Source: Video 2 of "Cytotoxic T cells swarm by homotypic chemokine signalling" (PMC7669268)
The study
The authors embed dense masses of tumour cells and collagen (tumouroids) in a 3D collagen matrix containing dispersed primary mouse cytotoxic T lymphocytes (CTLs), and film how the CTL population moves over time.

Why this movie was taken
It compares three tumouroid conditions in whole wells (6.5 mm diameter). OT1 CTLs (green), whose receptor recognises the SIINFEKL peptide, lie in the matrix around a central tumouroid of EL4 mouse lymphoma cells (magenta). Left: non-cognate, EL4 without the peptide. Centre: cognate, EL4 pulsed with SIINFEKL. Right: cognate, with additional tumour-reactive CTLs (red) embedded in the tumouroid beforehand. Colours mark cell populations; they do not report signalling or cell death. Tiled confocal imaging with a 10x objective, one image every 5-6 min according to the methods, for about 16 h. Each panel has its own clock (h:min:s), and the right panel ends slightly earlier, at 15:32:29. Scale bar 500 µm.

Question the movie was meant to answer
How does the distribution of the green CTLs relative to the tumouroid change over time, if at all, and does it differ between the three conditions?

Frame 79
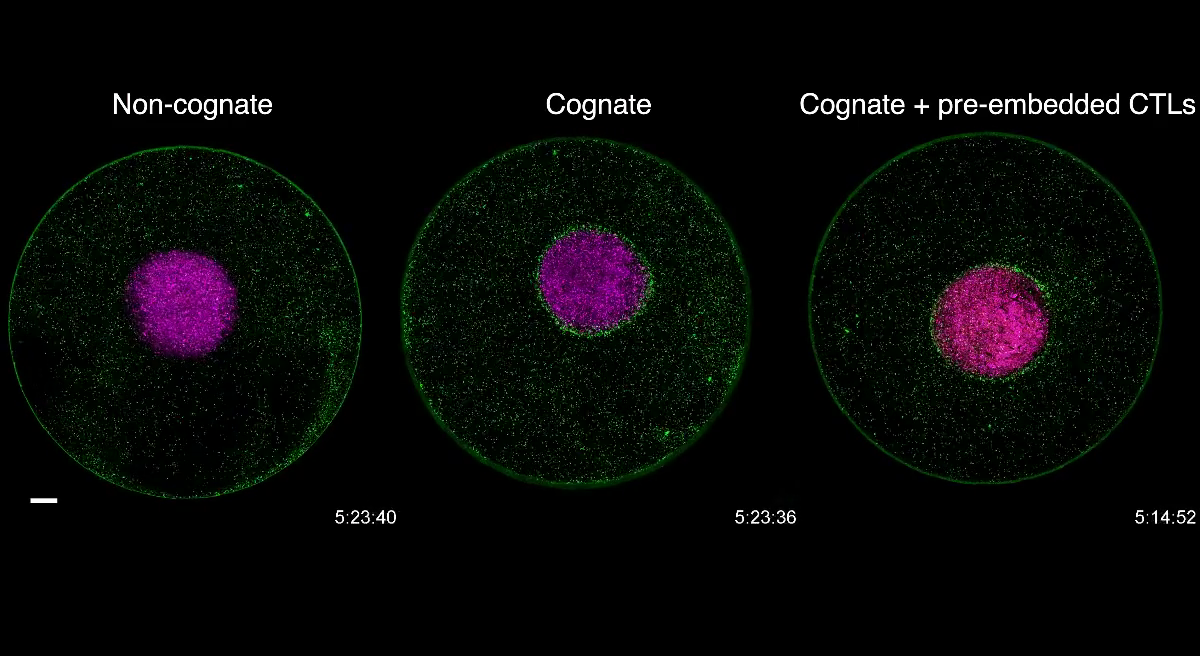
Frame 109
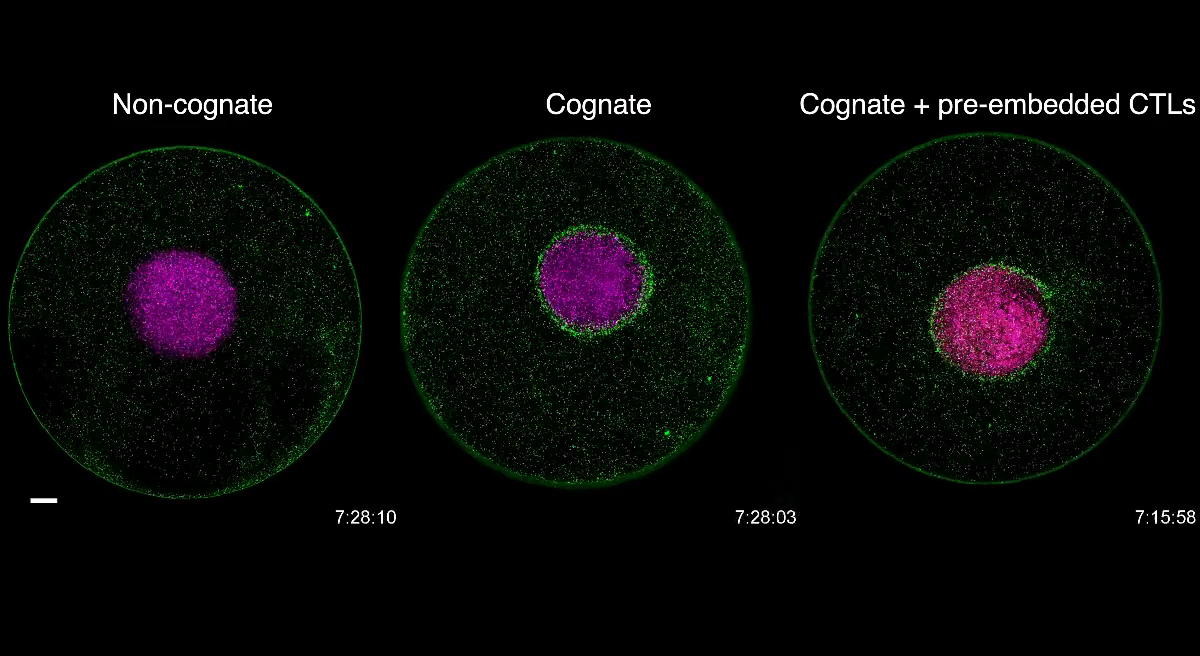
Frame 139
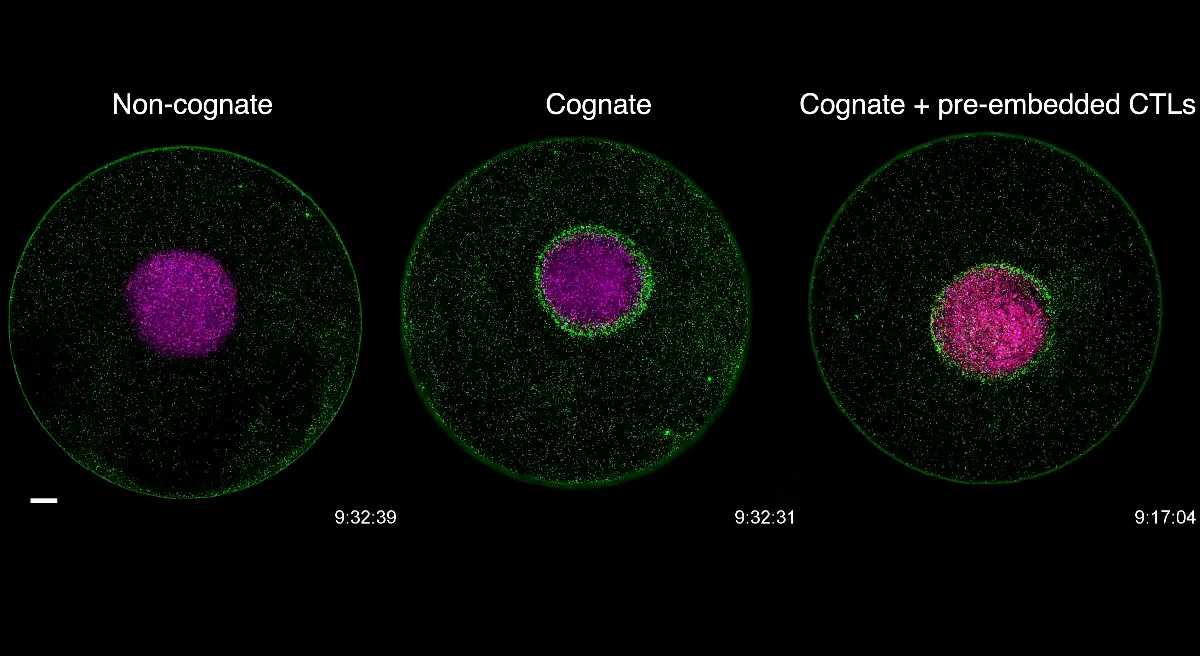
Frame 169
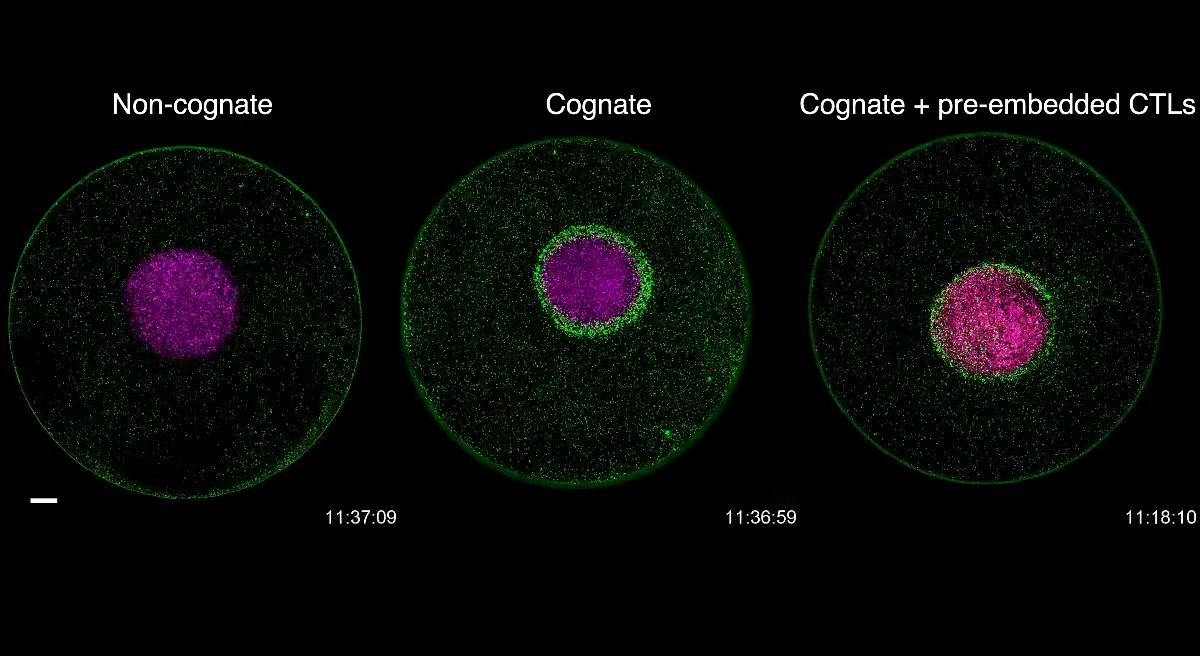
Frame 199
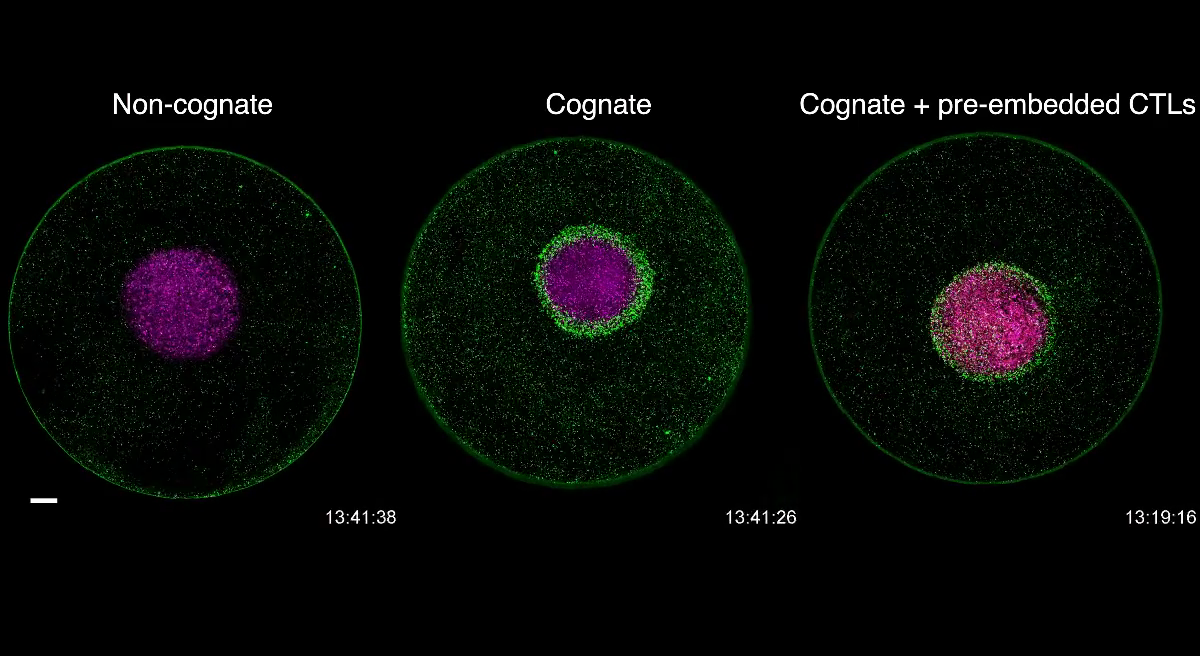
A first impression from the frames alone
Resident CTLs coincide with infiltration that has no front and reaches the centre. Seen: OT1 signal rises through the mass, centre included, while the rim stays thin. The cognate core stays almost empty behind a thick collar. The notes find no front advancing inward and similar early gains in the middle and outer parts. Inference: residents may turn a trapping surface into a permeable mass by depleting targets that stall newcomers, opening paths through killed cells, or lowering surface peptide-MHC. Entry from above or below the plane, or signal overlap with the resident label, could also look frontless.

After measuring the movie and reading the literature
Killer cells reach tumour centre when comrades inside
In the one filmed well where tumour-reactive killer T cells were already inside a model tumour, the newcomers' signal rose throughout it, centre included, instead of forming a thick collar at its edge; the source paper already reports this from three experiments.

What cannot be tested comes first: cells are about one pixel, only x,y views exist, and there is one well per condition. The movie therefore cannot show the route or the mechanism.

What is seen is clear. In the one well with resident CTLs, green OT1 signal triples at the centre (16 to 48); in the two wells without them it does not change (6 to 6, 7 to 7). Bright green grains go from about 0.1% to 9% of core pixels only with residents. The cognate tumouroid instead grows a thick collar. Rings from centre to edge make similar fractions of their final gain at each time, so no inward front is resolved. Three things qualify this: the outermost ring leads, the left side fills about twice as strongly as the right, and the published kymograph, by eye, lightens near the edge before the depth.

Leakage of the resident label is the main artefact to fear. Baseline green is raised, the gain correlates weakly with initial resident signal (+0.32), and resident signal itself rises early. But after frame 67 it is roughly flat while green doubles, and the local changes are not positively related (-0.19). Leakage probably adds a floor, not the rise. Matrix brightness drifts differently between panels, so only within-panel change is trusted.

The paper reports the result: it is Video 2's title, Fig 1D quantifies depth over three experiments, and Fig 1E plots it. It also supplies most of a mechanism. Bead masses, which cannot be lysed to make space, are entered deeply by newcomers that do not recognise the antigen. CCL3/4-secreting tumours draw CTLs in without residents, and deeper when antigen is absent, because CTLs then do not stop at the edge. Losing CCR5 reduces depth without abolishing it. Residents also halve tumour-cell number by design, a confound the first reader did not list. Entry from above or fast crossing could look frontless.

The first reader's further idea, that residents free cognate newcomers from arrest, remains possible but untested. The authors' statement that secreting cognate tumouroids are infiltrated as efficiently counts against needing it. Generality is weak: of two human movies with embedded T cells, one shows faint graded filling and one stays at the edge. The finding is real and already published; what remains is a small timing detail with ordinary explanations.

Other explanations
Not mutually exclusive.
1. Entry from above the imaged plane contributes, about 45%. For: the CTL gel was set on top of the tumouroid and wells imaged in x,y at NA 0.30. Against as sole cause: same preparation leaves the cognate core empty. Untestable here.
2. Fast in-plane crossing with continued arrival, so rings fill in parallel, about 40% as a contributor (inference). Lopsided filling continuous with the lower-left rim fits.
3. Local tumour density or one-well variation sets degree and lopsidedness, about 15%.
4. Lysis-opened paths as the necessary cause, about 10%. Against: bead masses. May still contribute.
5. Resident-label bleed-through as main cause, about 7%. For: raised baseline; green gain correlates +0.32 with initial red-minus-blue; red-minus-blue at the centre rises early (41 to 58, frames 3-67). Against: thereafter it is roughly flat (58, 62, 63, 61, 58, 57) while green doubles (23 to 48); gain versus change in red-minus-blue is -0.19.
6. Autofluorescence of dying cells, about 7%. Cannot be separated here; texture persistence did not discriminate. Against: CCR5 dependence of infiltration depth.

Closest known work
PMC7669268 (opened; source paper) is the nearest and the only paper opened: same movie, same result, with beads, secreting tumours and CCR5 loss. What is left as new is only the unremarked similar timing across rings in one well, and the untested idea that residents relieve arrest of cognate newcomers. Boissonnas 2007, PMC2118741: tried, not in the open collection; a lead from memory on antigen-dependent arrest, not tested. PMC7423901 and PMC8416057 (not opened, abstracts only): physical barriers or dense collagen and CTL function; no resident population described in the openings seen. Five searches found nothing closer.

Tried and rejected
First masks were contaminated by title text; redone on cropped frames. Texture persistence could not tell motile from static signal. Pixelwise green was treated cautiously because grains look grey-white from compression in all panels; conclusions rest on regional means. Bleed-through, magenta fading and global display scaling are disfavoured as the main cause, not fully excluded. Could not be run: unmixing, z-position, single-cell tracking, replicate wells.

